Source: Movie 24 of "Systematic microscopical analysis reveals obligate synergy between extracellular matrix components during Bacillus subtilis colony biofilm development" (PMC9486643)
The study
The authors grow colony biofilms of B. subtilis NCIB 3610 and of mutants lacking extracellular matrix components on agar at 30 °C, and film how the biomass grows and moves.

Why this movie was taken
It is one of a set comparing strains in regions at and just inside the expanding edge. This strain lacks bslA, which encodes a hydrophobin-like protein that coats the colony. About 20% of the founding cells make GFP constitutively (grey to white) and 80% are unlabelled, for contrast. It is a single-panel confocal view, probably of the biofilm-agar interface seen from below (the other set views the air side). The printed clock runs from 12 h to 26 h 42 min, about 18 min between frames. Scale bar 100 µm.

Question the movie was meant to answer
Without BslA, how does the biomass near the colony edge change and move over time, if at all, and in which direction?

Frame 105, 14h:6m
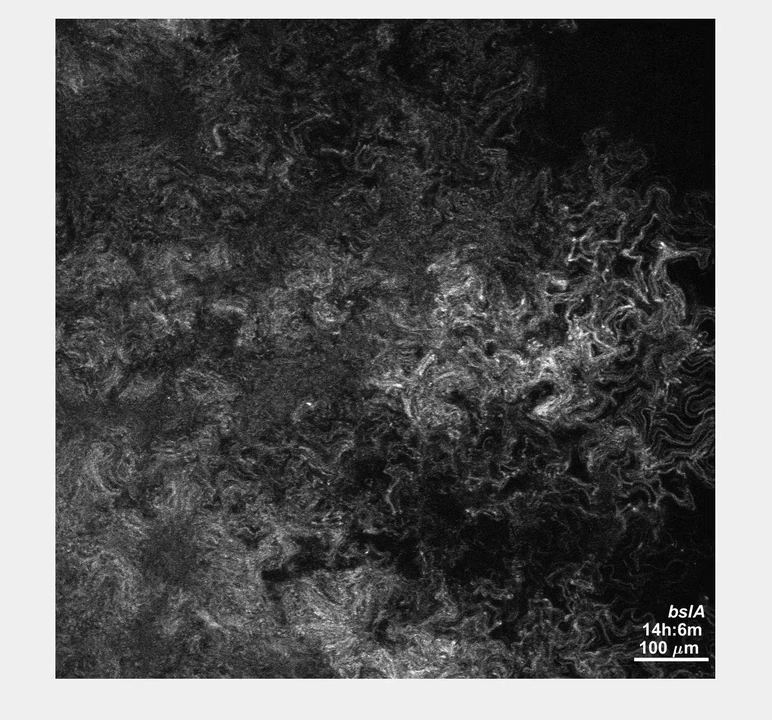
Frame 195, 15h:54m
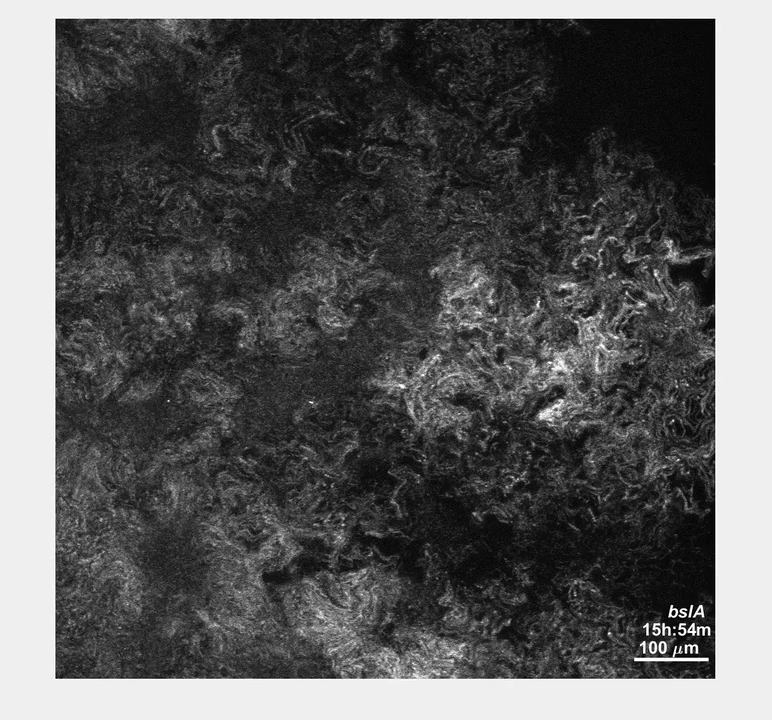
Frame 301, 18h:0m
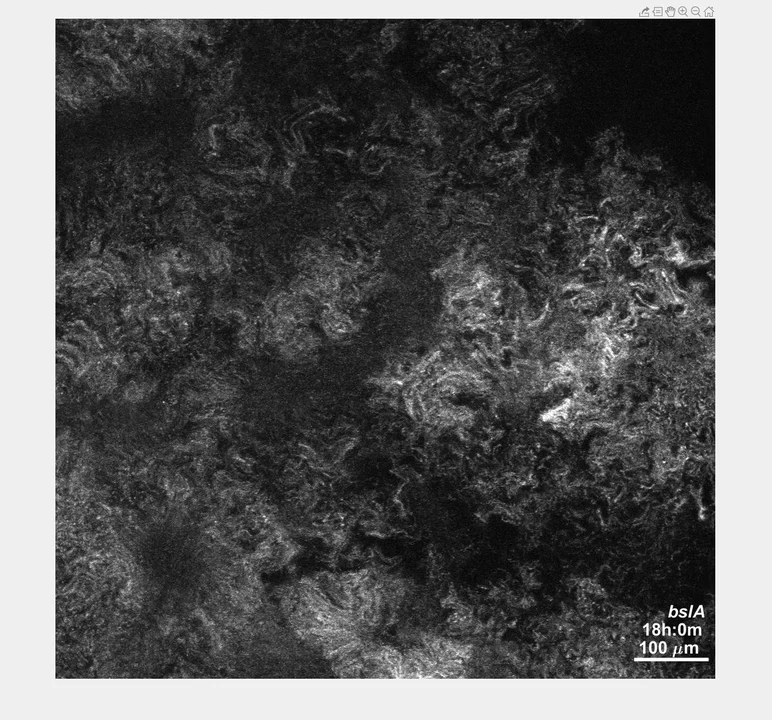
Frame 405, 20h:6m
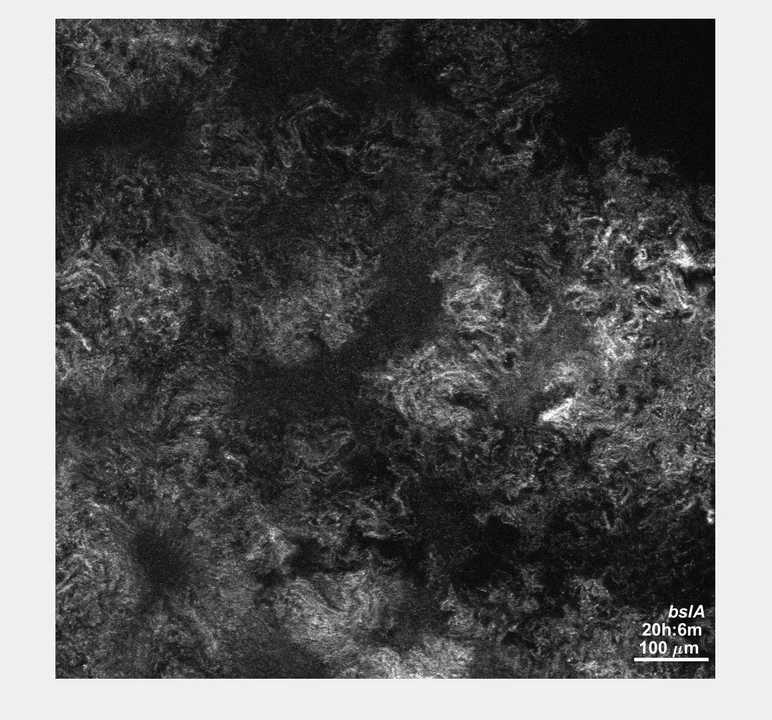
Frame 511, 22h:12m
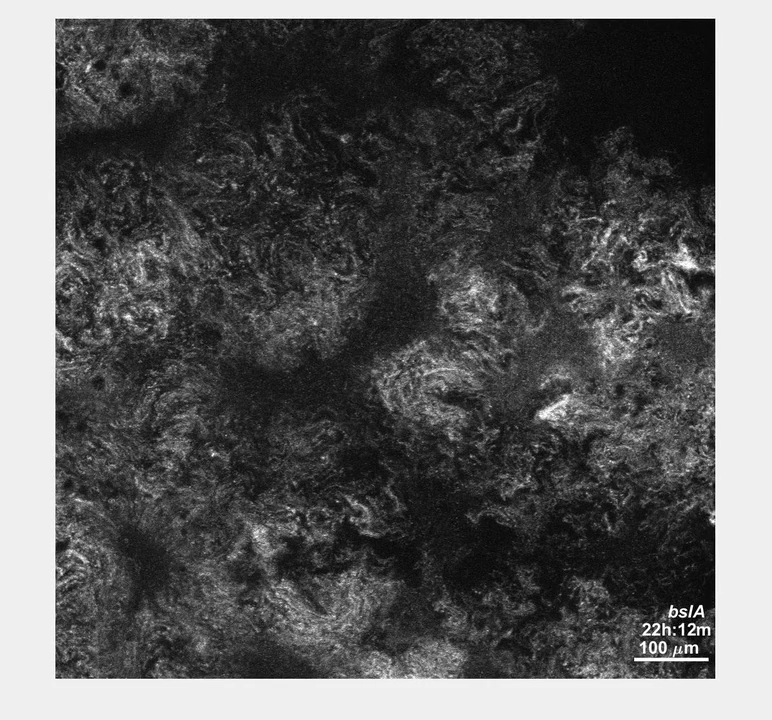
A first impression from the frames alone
A dark focus forms before any inward motion, gathers radial chains and later stretches into a long band. Frames: the patch loses labelled signal by about 14 h, two hours before its surroundings move. Chains then line up radially around it, it drifts inward, and after about 22 h it elongates into a band. Inference: a local lift-off may nucleate a fold, with radial chains recording tension toward the focus. The time order makes it a candidate predictor of where folds form. An expanding unlabelled lineage could also darken it but would not readily explain radial alignment.

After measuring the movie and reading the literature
Dark spot in biofilm becomes a fold
In one Bacillus subtilis colony lacking its surface-coat protein BslA, a spot on the underside fades from the start of filming while nearby material creeps towards it, and hours later it is carried inward and stretches into a long fold-like band, but such spots are not a dependable forecast of where folds form.

This rests on one spot in one colony, with no depth images, no viability dye and no second bslA underside recording. The mechanism is therefore untested.

The spot is real. From the first frame it loses labelled signal relative to its surroundings, to 78% by 13.8 h and 51% by 19.2 h, while the field as a whole keeps its brightness. It also loses fine texture while the ring around it stays sharp. Bleaching or global focus drift would not do this.

The first reader's order needs correcting. The inner mat does not reverse inward until about 16 h, so the spot precedes that. But neighbouring material is already converging on it at 12-13 h, in every window setting and under time reversal. Against this, the spot is only at the 10th percentile of the whole field at first, and a wider ring shows nothing unusual, so the gathering is slow and local. Radial chains come last: order around the spot is unremarkable until about 20 h, then exceeds every control at 23-25 h as the mat drags inward. That looks like a result of the drag. The spot travels about 53 um inward and its aspect ratio rises from about 1.5 to 3.1.

Convergence argues against an unlabelled clone pushing outward. I favour local buckling with lift-off, possibly started by local death; both are inference from a projected movie.

It is not a dependable predictor. Of 7 later convergence sites picked by rule, 3 had dimmed strongly by 14.7 h and only this focus also had convergence in the lowest tenth. Of 8 early-dimming sites, 2 were among the 15% most convergent places later.

No other strain repeated the full sequence (0 of 3). Wild type shows dimming patches, 3 of 4 converging by 17.4 h but 1 of 4 at 14.7 h, and no long band; tapA and epsH lack comparable dimming. The general link between dimming and convergence is no stronger in wild type than in tapA, which counts against reading it as a signature of folding.

The source paper reports inward reversal, channels and folding in wild type and bslA, and Fig. 7B shows older bslA edges crossed by dark lines. I found no account of the early focus. The nearest known idea, basal death zones that gather biomass and presage wrinkles in B. subtilis, is close; inward flow giving radial order is also known. What is left is a time order at one focus: a modest lead.

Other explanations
Local cell death at the base starting the buckle: about 20% as initiating cause. For: a basal death zone that detaches and draws biomass in is the published B. subtilis model. Untested: no dye; that pattern is dated after 24-48 h.
Base pressed into or pulled relative to the agar so the stack misses it: about 8%. The paper says wild type presses into agar and bslA folds in on itself. No z data to exclude it.
Reporter loss or oxygen-limited GFP: about 6%. Explains dimming without convergence at other sites, but not the gathering here.
Expanding unlabelled lineage: about 5%. It should push outward; divergence at the spot is negative in every PIV setting.
Bleaching, global focus drift, display scaling: about 1%. Field mean is stable and the ring stays sharp.

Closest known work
NEAREST: PMC5863959 (opened by passages), a model paper summarising Asally et al. 2012 PNAS (not opened). Same: in B. subtilis colonies a basal region detaches, biomass converges on it and it presages a wrinkle. Differs: death dye, whole-colony wrinkles, later time, no chain orientation or bslA mutant.
PMC9486643 (source, opened): inward reversal, channels, folding; no early focus found.
PMC9208754 (opened): P. aeruginosa buckling-delamination makes hollow channels filled by motile bacteria; other species, under flow.
PMC6533293 (opened): chaining B. subtilis, stress at -1/2 defects and vertical lift-off; different geometry.
PMC8963879 (opened): inward flow aligns rods, including B. subtilis, radially into asters; matches radial order following inward drag, but around closing gaps.
PMC6453567 (abstract only): V. cholerae wrinkling and delamination.
LEFT AS NEW: the time order at one focus in a bslA colony.

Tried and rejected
General predictor of folds: rejected as weak (3 of 7 sites; 2 of 8 early-dimming sites; rho 0.31 between early dimming and later convergence).
Hand-picked fold sites gave an upper-left site with little early dimming; the rule-picked upper-left site did dim (5th percentile), so the hand-picked result is withdrawn.
Claim that the dimming-convergence link separates folding from non-folding strains: withdrawn, since wild type is no higher than tapA.
Raw-gradient radial order replaced by a normalised one. First PIV script returned nothing. Nominal p values are not used because PIV windows overlap. Lengths in a check used 69 px per 100 um; the bar is 73 px, so only ratios are quoted. mmc19 and mmc20 showed other views and were not used as controls. Folders on disk that I had not opened could not be viewed.

